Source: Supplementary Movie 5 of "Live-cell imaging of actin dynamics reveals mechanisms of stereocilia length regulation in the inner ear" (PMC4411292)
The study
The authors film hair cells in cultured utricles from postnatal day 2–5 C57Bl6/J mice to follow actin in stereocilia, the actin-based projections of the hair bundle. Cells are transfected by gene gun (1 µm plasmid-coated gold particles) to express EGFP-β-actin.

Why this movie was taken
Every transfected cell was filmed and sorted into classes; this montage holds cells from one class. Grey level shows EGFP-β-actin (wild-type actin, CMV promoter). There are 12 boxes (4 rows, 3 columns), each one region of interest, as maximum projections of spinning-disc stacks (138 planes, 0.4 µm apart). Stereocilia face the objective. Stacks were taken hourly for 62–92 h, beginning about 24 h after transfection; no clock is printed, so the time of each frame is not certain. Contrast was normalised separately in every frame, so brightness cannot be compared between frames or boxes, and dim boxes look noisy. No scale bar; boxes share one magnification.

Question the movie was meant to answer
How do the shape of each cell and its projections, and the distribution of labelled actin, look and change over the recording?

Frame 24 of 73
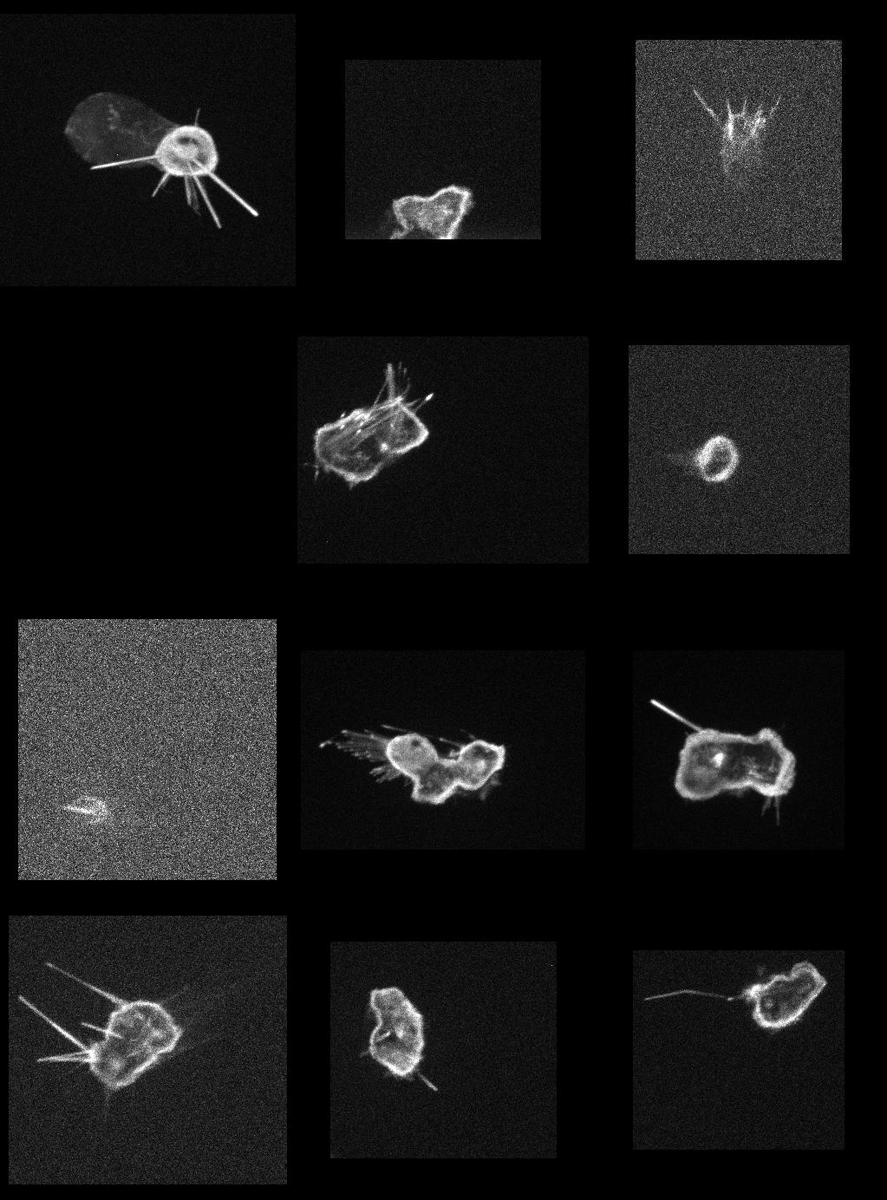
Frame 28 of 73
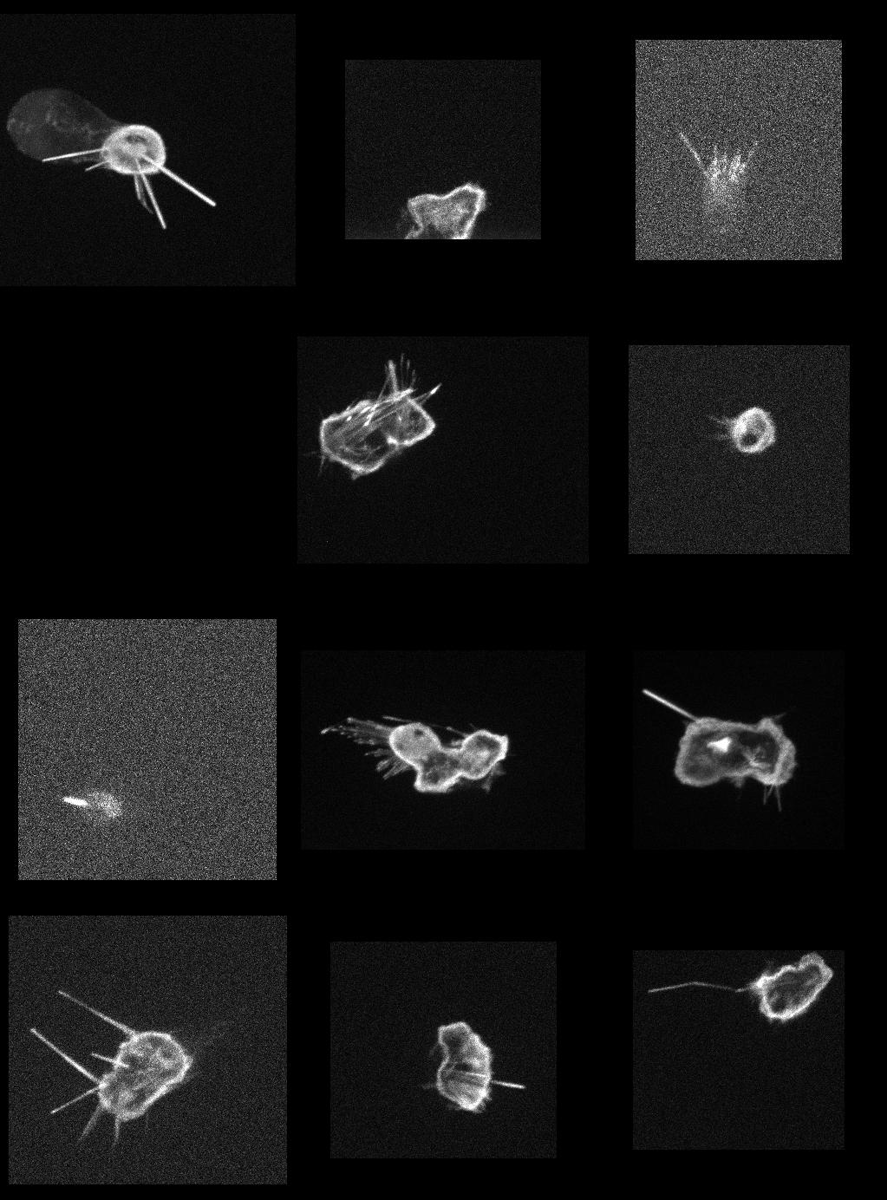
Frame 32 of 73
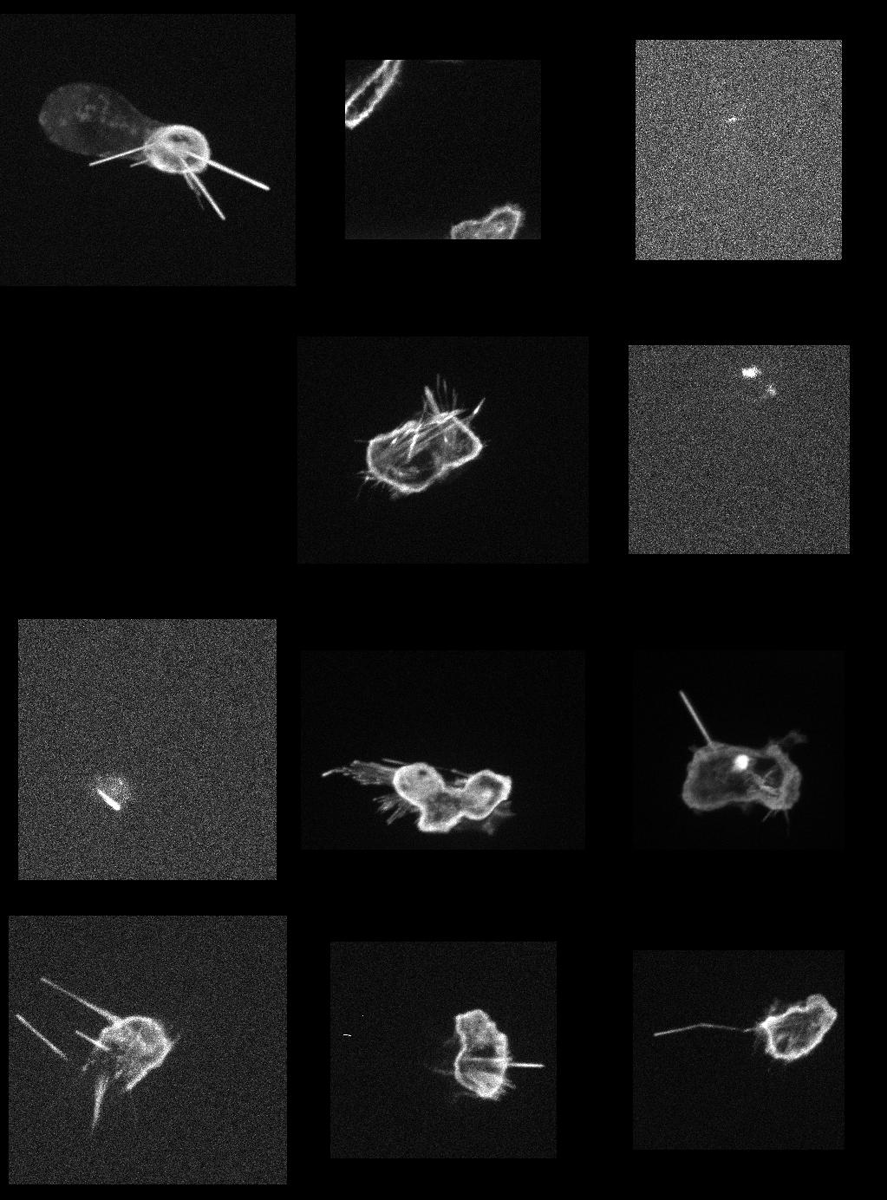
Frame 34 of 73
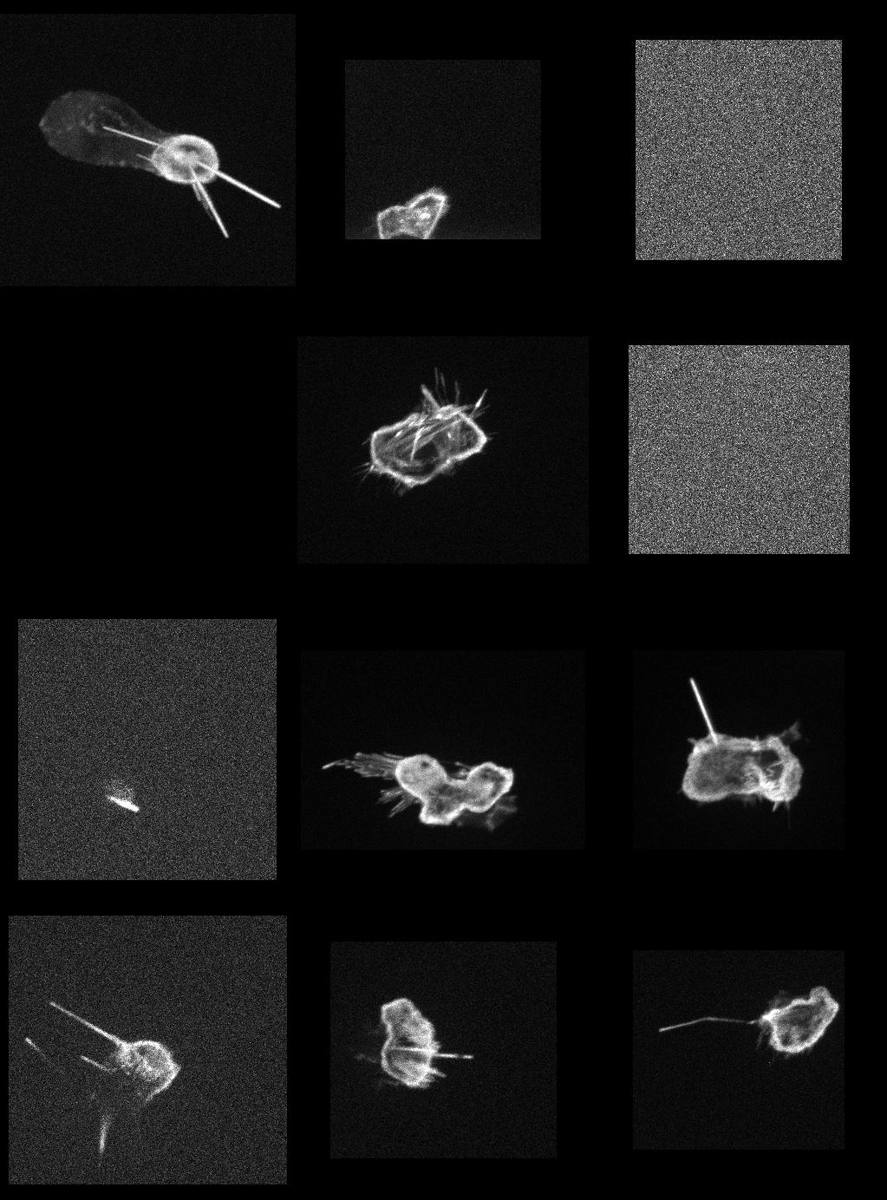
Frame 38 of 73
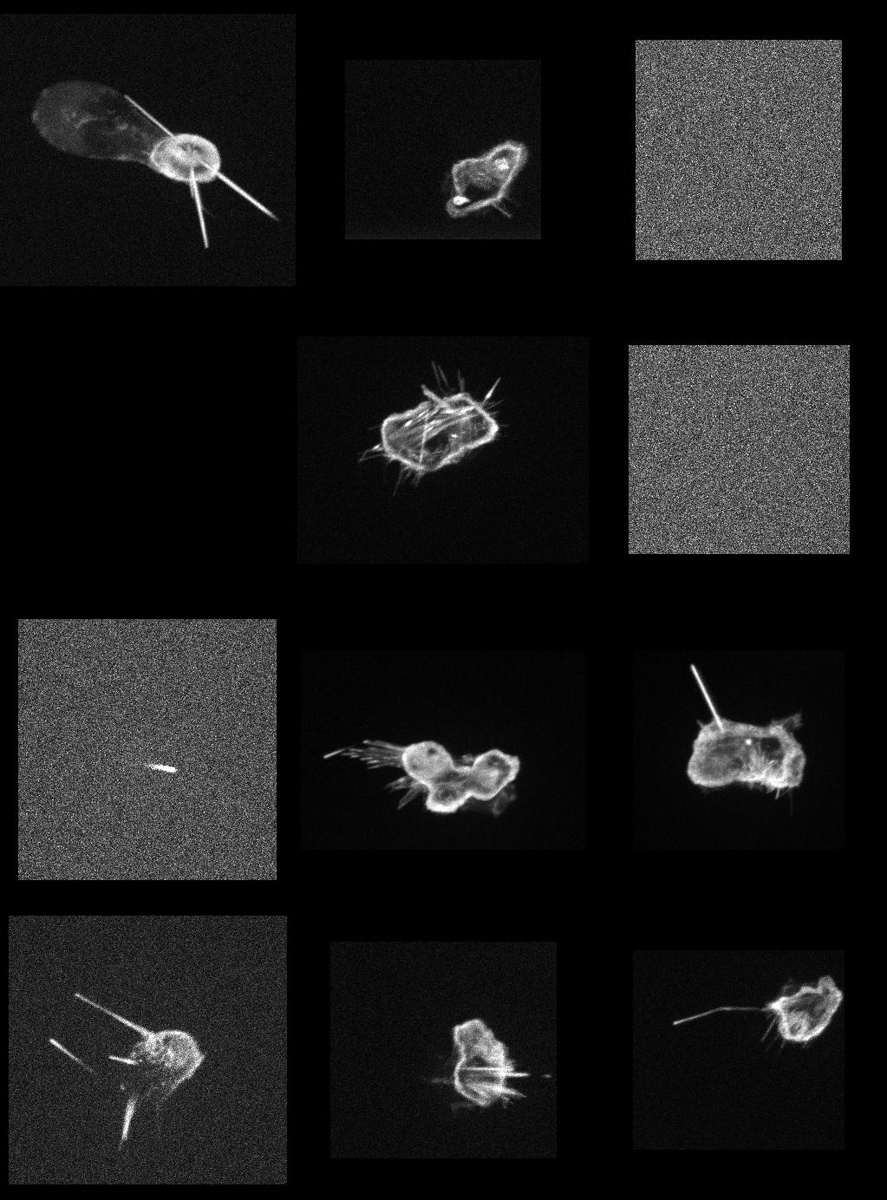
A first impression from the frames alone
Abrupt changes in several cells cluster in the same one or two intervals. Between frames 29 and 31 the third-row right rod pivots, the third-row left rod swings, the bottom-left cell loses view of its lower side, and the second-row right and top-right cells begin to disappear. The earlier notes mostly treat these as separate events in separate cells. Their timing suggests a shared cause, such as tissue tilting, folding or contracting, or a medium or stage disturbance. Free projections would then act as tilt reporters, and part of the apparent loss of basal support would be passive. This is an inference: it is not stated which boxes share an explant.

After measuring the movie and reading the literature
Apparent shared jolt pools cells from separate recordings
Five filmed inner-ear cells seem to change abruptly together, but one of the five follows a different recording schedule from the other four, and the coincidence is better explained by stage re-centring, cells drifting out of the imaged depth and locally swinging rods than by one tilt of the tissue.

The decisive tests cannot be run: there are no stacks, stage log or box-to-explant map, so angles cannot be measured against each cell's own surface. What follows rests on projections.

All five named cells do change. In the third-row right cell a rod turns from about 157° to 117° between frames 26 and 31 with little change in outline. In the third-row left cell a short rod swings by more than 100° at frames 29-31. The bottom-left cell loses its lower-left part, and the top-right and second-row right cells fade out by frames 33-34.

A single cause for all five is unlikely. Frame-to-frame drift and recording breaks sort the boxes into groups, and one of the five, third-row right, sits on a different schedule from the other four. Those four may belong to one run, so a shared event among them stays open.

Tilt is not supported by the two controls I could measure. A filament in the bottom-right cell, which drifts with third-row right, turns about 2° over frames 28-31 while the rod turns about 34°. A Movie 6 bundle follows the third-row left drift at 29>30 but stays at 145-149° in frames 29-32. Each control is one in-plane angle and could miss some tilts.

Several measurements point the other way. Cells drifting with third-row left share a small step at 29>30. In the top-left cell, on the same schedule, the two long projections turn by about 8° and 12° at frames 29-31, before a larger swing of one of them. About half of the third-row right turn falls in an interval when its field was re-centred. The clustering test gave P about 0.10 but flagged only two of the five named cells in that window, so it cannot show absence.

Technical causes cover much of the rest. At 31>32 six boxes were re-centred, and two other Movie 2 cells show the same step. Three of the five cells lose deep structure, with tips outlasting bases in the clearest two, which suggests that they leave the stack; this is inferred. A related Movie 2 cell clips in a similar way later, at frames 36-45. The first reader's idea that some basal loss is passive therefore partly survives.

The paper does not discuss synchrony or tilt, and drift correction in utricle explants is known. The two rod pivots remain descriptions without a tested cause. One cell appears in both a damaged and a stereociliogenesis montage.

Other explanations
1. One tilt, fold or contraction across all five (about 3%). Against: r3R's separate schedule; 2 of 2 drift-matched controls stable.
2. A shared axial shift or disturbance in the run or runs holding the other four (about 25%). For: r1R, r2R and r4L lose deep structure at 30-33; shared 29>30 step; small concurrent turns in r1L. Against: r4L jumps alone by (-25,-26) px at 30>31; the Movie 6 partner does not swing; a Movie 2 cell of the same drift family clips only at 36-45; a larger shared step at 50>51 (about 25 px) leaves the r3L rod at 124-129°. Untested: z position.
3. r1R and r2R die (about 10%). For: no return of signal. Against: graded loss, with body first and tips last clearest in r1R, in a drift-locked pair.
4. For the 2 pivots only: poorly anchored stereocilium tipping over (about 55%); a detached fragment seen in projection (about 20%); disturbance during re-centring, r3R only (about 15%). None is tested.

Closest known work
- PMC7535933 (opened), nearest: live mouse utricle explants, with sample drift corrected by semi-automatic z adjustment and x-y registration. Same tissue and nuisance; it follows centrioles, not damaged bundles.
- PMC11355451 (opened): stage relocation between samples displaces fields; focus drift prevented by refocusing. Same artefact class, cultured cells.
- PMC4411292 (opened): source; same movies, no synchrony analysis.
- PMC6981779, PMC8859912, PMC3462194 (abstracts only): stereocilia insertion-point weakness and rootlet anchoring; biolistic transfection and bundle damage.
What is left as new: only the description of two uncontrolled rod pivots (2 cells), with no tested cause.

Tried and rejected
- Pooled change-point test: P about 0.10, post hoc window, flags only 2 of the 5 named boxes; not used as evidence of absence.
- The 31>32 cluster as biology: 3 of 4 flagged boxes are re-centred there.
- The Movie 2 box with drift correlation 0.98 to r3C: not independent, apparently the same cell (same-frame r 0.965-0.994 against 0.817-0.965 at a 20-frame offset in 7 frames).
- r1L as a same-explant control: dropped, since it shares schedule and first steps but not later co-movement with r3L.
- Automatic rod detection failed in many r3L frames and was replaced by brightest-component moments; some r1L left-rod values in a check are unreliable, so a check was used for the later swing.
- Blank-box displacements and r2L after frame 18 were excluded. Box finding merged Movie 4 and parts of Movies 1, 2 and 6.

